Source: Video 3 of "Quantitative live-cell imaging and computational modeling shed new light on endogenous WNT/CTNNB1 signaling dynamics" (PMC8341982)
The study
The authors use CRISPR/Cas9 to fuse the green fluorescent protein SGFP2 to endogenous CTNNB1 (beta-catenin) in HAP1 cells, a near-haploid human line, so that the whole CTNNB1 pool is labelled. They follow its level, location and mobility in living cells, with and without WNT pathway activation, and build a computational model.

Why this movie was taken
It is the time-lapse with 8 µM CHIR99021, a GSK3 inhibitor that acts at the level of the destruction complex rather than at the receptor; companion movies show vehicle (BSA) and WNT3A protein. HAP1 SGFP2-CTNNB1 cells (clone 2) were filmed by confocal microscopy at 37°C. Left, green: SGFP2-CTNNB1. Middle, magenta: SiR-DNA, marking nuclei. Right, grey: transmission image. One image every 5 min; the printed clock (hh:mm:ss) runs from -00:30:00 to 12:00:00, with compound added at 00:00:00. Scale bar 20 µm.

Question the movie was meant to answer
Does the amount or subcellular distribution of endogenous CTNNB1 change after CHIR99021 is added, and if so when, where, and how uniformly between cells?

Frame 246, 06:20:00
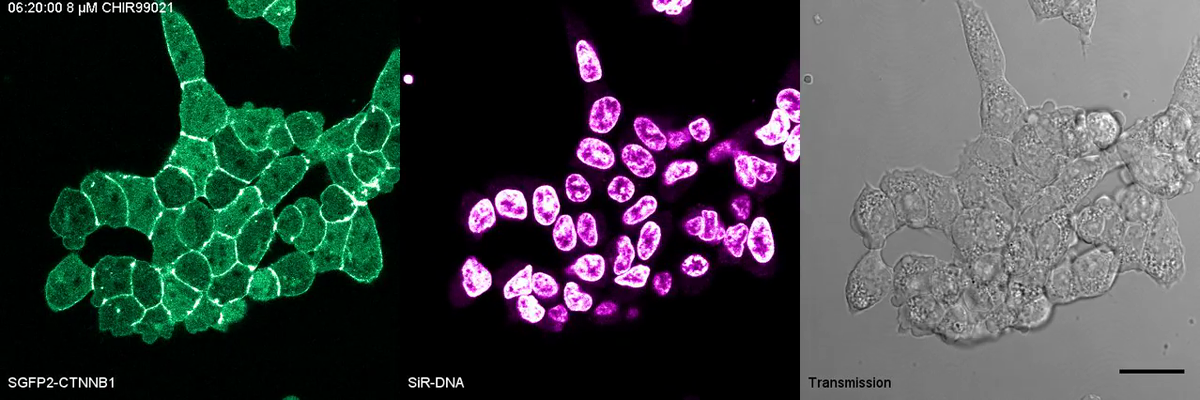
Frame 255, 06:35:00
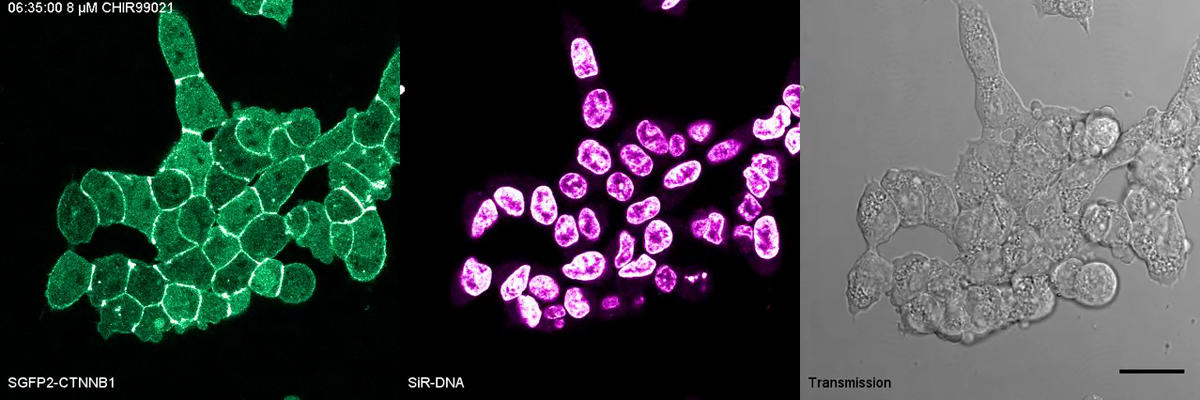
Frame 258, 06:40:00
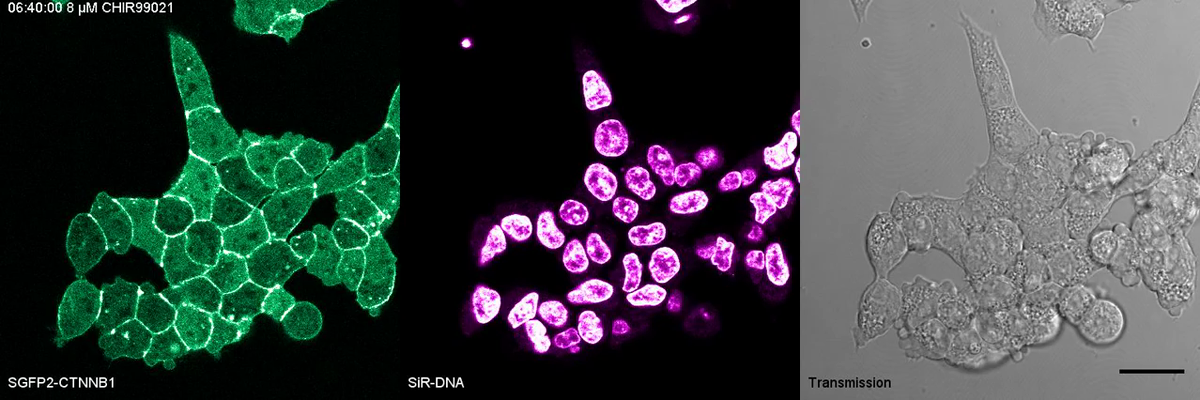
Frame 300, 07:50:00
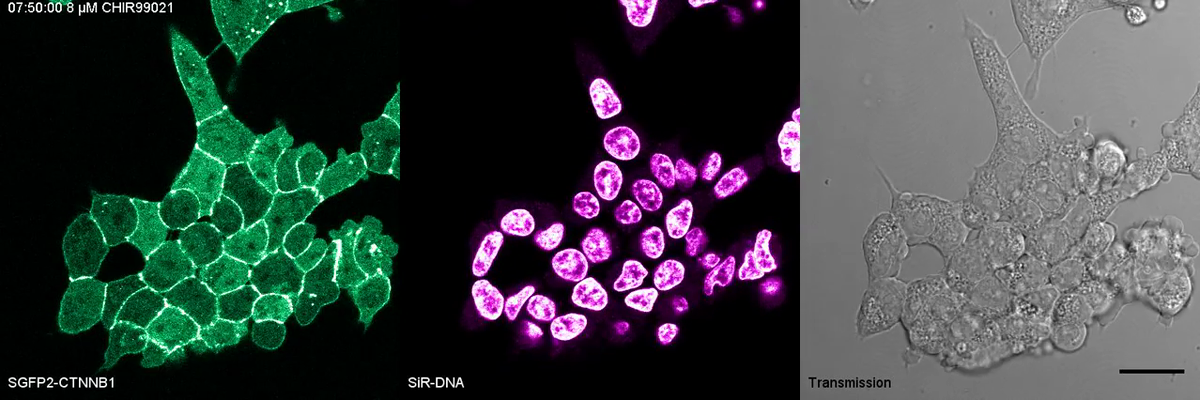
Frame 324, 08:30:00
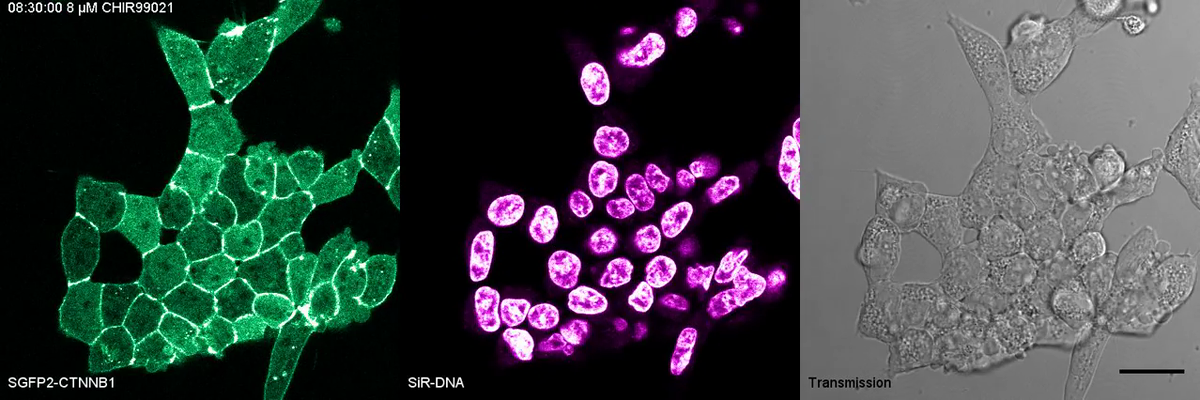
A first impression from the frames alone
Whole-cell CTNNB1 levels diverge after the common rise, without a simple edge-versus-centre rule. Cells rise fairly evenly until about 06:20, then separate. The left outer cell is dim from about 08:25 and the left pointed cell is dim at the end, whereas the upper tip and neck cells stay bright although they also have free edges. From about 10:55 very bright and dark cells adjoin near the lower right. Nucleus and cytoplasm vary together, favouring differences in total free pool over differences in transport. Once GSK3-dependent degradation is blocked, differences in synthesis or residual degradation would be exposed; mechanical state, drug handling and cell thickness are other possibilities.

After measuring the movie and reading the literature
Cells diverge in beta-catenin despite sustained GSK3 inhibition
After a GSK3 inhibitor raised beta-catenin in every tracked cell for hours, 5 of 13 cells followed from the start lost a clear part of their nuclear signal while others held or gained, so the flat average in this field hides opposite behaviours; the cause is untested.

What cannot be tested here comes first: these movies carry no volume marker, no measure of synthesis or degradation, and no drug level, so cause is inference. Sister and cell-age tests were not done.

The observation itself holds. After CHIR99021, all 25 tracked cells rose between 2 and 4 h and all 23 between 4 and 6 h. Relative spread of nuclear signal stayed near 0.2 until 6 h, then doubled to 0.44 at 12 h, with separate confidence intervals. The mean barely moved. The fall of the dimmest tenth is clear; the rise of the brightest tenth is within its intervals.

Tracks show the histories. Of 13 cells followed from near time zero, 5 fell by more than 0.3 log2 after 6 h, one by more than half; others held or rose. Later-starting tracks add none. The left pointed cell is one of the losers: it was not always dim. Level at 2 h does not predict the end level (rho 0.12); level at 5 h does (0.81, n=13). Distance from the edge does not matter consistently, though cells with more free edge or larger area tend to be dimmer.

Several measurements cut the other way. One loser's cytoplasmic ring did not fall, and nuclear and ring changes correlate only modestly. Level and nuclear-area changes correlate negatively, so dilution contributes; after scaling by nuclear area four of 13 cells still fall by about 36-48%. In the authors' Video 5, spread at 8 uM also widens (0.24 to 0.37), but its low end falls only slightly, and the BSA control drifts too (0.61 to 0.79; DMSO 0.64 to 0.69) near background.

The first reader's preference for differences in total free pool over transport is supported by static nucleus-cytoplasm agreement (r 0.92), less by the changes. Synthesis differences with degradation blocked cannot lower a pool without dilution, so some cells probably resume net removal. Residual or recovered destruction-complex activity at limiting dose is the best account (about 50%); reduced synthesis with an incomplete block is the main rival. In WNT3A, 9 of 9 long tracks seen beyond 8 h fall.

The source paper states heterogeneity under CHIR, citing 4 h data, and plots later cells in Video 5 and Figure 8-figure supplement 1 without tracks that I found. Kafri 2016 described variable decline after Wnt3a but homogeneous accumulation under LiCl. What is left as new is a late single-cell split under direct GSK3 inhibition, in one field.

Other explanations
1. Falling synthesis with incomplete block of degradation: about 22%. Gives true declines; separating it needs mRNA or cycloheximide data.
2. Persistent synthesis differences alone with degradation blocked: about 5%. Against: declines in 5 of 13 and no early rank prediction.
3. Growth/spreading dilution, thickness or focus: about 12% as main cause. For: fold-area rho -0.47, cell-area rho about -0.5. Against: 4 of 13 still fall after nuclear-area scaling; static nuclear-area r -0.09 at 11.75 h; sharp neighbours in one optical plane. No volume marker, so not excluded.
4. Lineage, ploidy or cell-cycle phase: about 8%; not tested.
5. Transfer into junctions: about 3%; level and border signal are weakly positive (0.31), not negative.
Drug uptake, efflux or metabolism would be an upstream cause of the best account. SiR-DNA level, a poor and display-saturated proxy for dye handling, gives r 0.03 at 11.75 h, though rho with later fold change is -0.34 to -0.41 in two windows.
Shared bleaching or display scaling cannot move neighbours in opposite directions.

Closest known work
PMC5161448 (Kafri 2016, opened): exogenous YFP-beta-catenin, single-cell traces. Same: variable rise and decline after Wnt3a, nucleus and cytoplasm in parallel, degradation invoked, no pattern in daughters. Differs: under the GSK3 inhibitor LiCl accumulation was synchronous and continuous for 10-11 h in all cells (n=18 nuclei) and clustered as homogeneous. Left as new: a late split with declines in some cells under a direct GSK3 inhibitor, on the endogenous protein.
PMC8341982 (source, opened): states heterogeneity, plots all cells over time, no tracks found.
PMC8752093 and PMC9457612: seen in search only, not opened.

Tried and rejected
Stage jump at 06:40 as trigger: no intensity step. Debris inflated CV in Videos 1 and 2 and was excluded by nucleus/ring ratio and size. First tracking broke at the jump and was redone with registration. Distance to edge and neighbour clustering: no consistent predictor. Vehicle relative spread is large because the signal is near background, so the first reader's refutation test is not clean. Digitised Video 5 widths ignore dot overlap; the 4 uM row is unreliable (digitised medians fall below the plotted circles), so only its plotted mean curve is used. Sister-cell and age-since-division tests were not done.

